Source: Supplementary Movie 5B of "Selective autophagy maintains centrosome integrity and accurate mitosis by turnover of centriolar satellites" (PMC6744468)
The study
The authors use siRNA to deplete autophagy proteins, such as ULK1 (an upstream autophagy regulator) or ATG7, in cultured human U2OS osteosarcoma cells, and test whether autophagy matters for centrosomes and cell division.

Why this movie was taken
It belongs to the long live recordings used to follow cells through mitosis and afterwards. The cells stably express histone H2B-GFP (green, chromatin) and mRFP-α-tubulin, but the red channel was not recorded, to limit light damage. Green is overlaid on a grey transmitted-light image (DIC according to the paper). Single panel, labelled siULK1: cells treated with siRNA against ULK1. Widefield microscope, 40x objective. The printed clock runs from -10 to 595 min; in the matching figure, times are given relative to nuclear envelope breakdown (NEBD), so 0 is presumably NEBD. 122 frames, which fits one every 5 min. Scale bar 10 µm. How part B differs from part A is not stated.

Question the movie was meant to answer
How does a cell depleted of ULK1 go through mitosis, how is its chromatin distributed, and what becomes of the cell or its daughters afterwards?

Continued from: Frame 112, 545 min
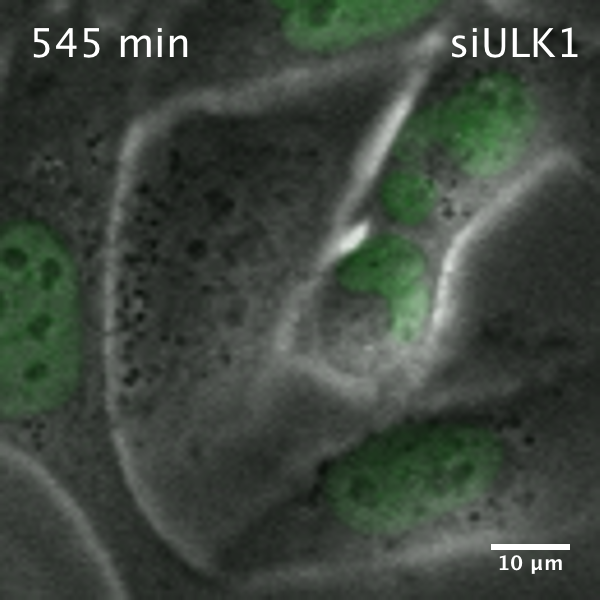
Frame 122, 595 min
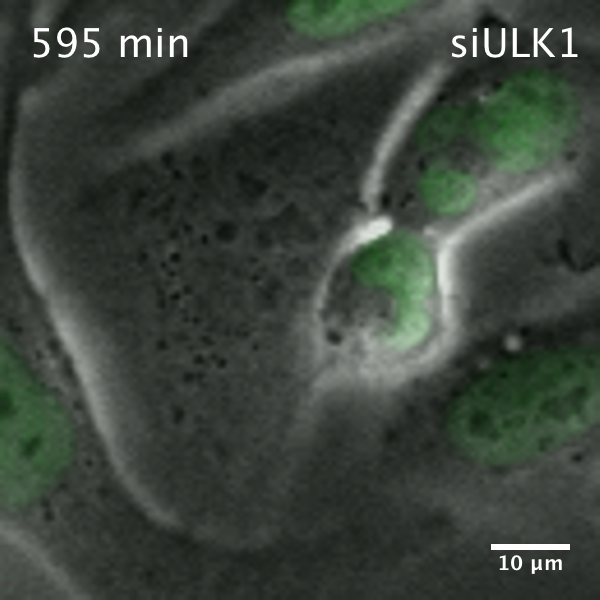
The cell's products end the recording as two bodies that pull apart again, which strengthens the reading of a binucleate daughter beside a mononucleate one. The mononucleate daughter stays angular until about 570 min, then draws in its corner and by 595 min is rounded, about 18 by 21 µm, so the recovery I saw at 545 min did not last. Opposing indentations now pinch the border, and the gap between the small and kidney-shaped nuclei, under 1 µm at 570 min, widens to about 4 µm. Cortical contraction with loosening adhesion probably drives this, making re-fusion less likely, though a thin bridge could remain.

Every nucleus keeps an even interphase H2B texture, without blebbing or fragmentation, so death is not evident. The extension of the oval nucleus is still a dim, rounded lobe on a neck, so it is part of that nucleus rather than a separate fourth one. The small nucleus carries a small bud facing this lobe, which suggests that the two were once drawn out from linked chromatin.

A long mitosis thus ended in unequal nuclei, consistent with multipolar missegregation; poles and ULK1's causal role need tubulin and larger control numbers.

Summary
The cell rounds up before mitosis (−10 min), and its nuclear outline is lost at about 0–10 min. Normally, the spindle checkpoint holds back anaphase until kinetochores are attached, then one spindle axis and one furrow give two equal daughters, as in the control-siRNA cell of Movie 4A, which separates its chromosomes at about 90 min. Here mitosis lasts about 180 min. The chromosomes gather slowly into a bar from about 50 min, form a tight plate 12–13.5 µm long at 115–150 min, and loosen into a ragged mass by 165–170 min. At 185 min the cell abruptly forms three lobes, and by 190 min its H2B lies in three unequal sets, probably a multipolar anaphase. It blebs, separates visibly into a large and a small body (205 min), then gathers into one cluster (230 min). The products flatten slowly from about 260 to 385 min, revealing three nuclei. Between 465 and 595 min they most likely form a binucleate cell, whose larger nucleus carries a thin lobe, beside a mononucleate one. None shows apoptotic fragmentation.

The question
The movie answers partly. This siULK1 cell passes through a mitosis about twice as long as that of the control cell, distributes its chromatin unequally (185–190 min) and yields surviving products with three unequal nuclei, holding roughly half, a third and a seventh of the H2B signal. The outcome is clear; the route is less so. Three lobes, three chromatin sets and three nuclei suggest a tripolar division with partly failed cytokinesis, but without tubulin the poles cannot be counted. In the same study's Movie 3A, an siATG7 cell with tubulin recorded shows three tubulin foci around a three-armed chromosome figure, which makes this reading plausible here without proving it. The boundary between daughters is probable, not proven. Extra centrosomes after Ulk1 silencing are known in mouse fibroblasts (PMC5473638), but one depleted cell and one control cell cannot show that ULK1 loss, autophagy or surplus centrosomes caused this, and later fate stays unknown.

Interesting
1. The chromosomes hold a single tight plate for at least 35 min, then lose it before a three-way division (115–185 min). Clustered extra poles may have split, or cohesion may have weakened during the arrest and centrioles separated, as in other cells held at metaphase (PMC3149067); plate rotation could explain the loosening alone. The loosening is clear; its cause is a guess. Confocal imaging of centrin, kinetochores and sparse-labelled tubulin, with short arrests compared to long ones, would separate these.

2. The small chromatin-bearing body moves away and returns (205–230 min), and later its nucleus probably shares a cell with the oval one. No H2B strand joins them while apart, so a surviving cytoplasmic bridge could have retracted and merged them, turning a three-way division into two cells. The return is clear; the mechanism is a guess. A membrane marker, a midbody marker and photoactivated cytoplasmic GFP would test it.

3. From about 255 min to the end, the oval nucleus keeps a thin, dim lobe pointing at the small nucleus, which later shows a bud facing it. Chromosomes trailing between two poles could have been wrapped into one nuclear neck and could also have blocked the furrow there; pressure from the crowded, spreading cell could shape it instead. The lobe is clear; its origin is uncertain. Imaging of centromeres and a nuclear envelope marker through anaphase would test it.

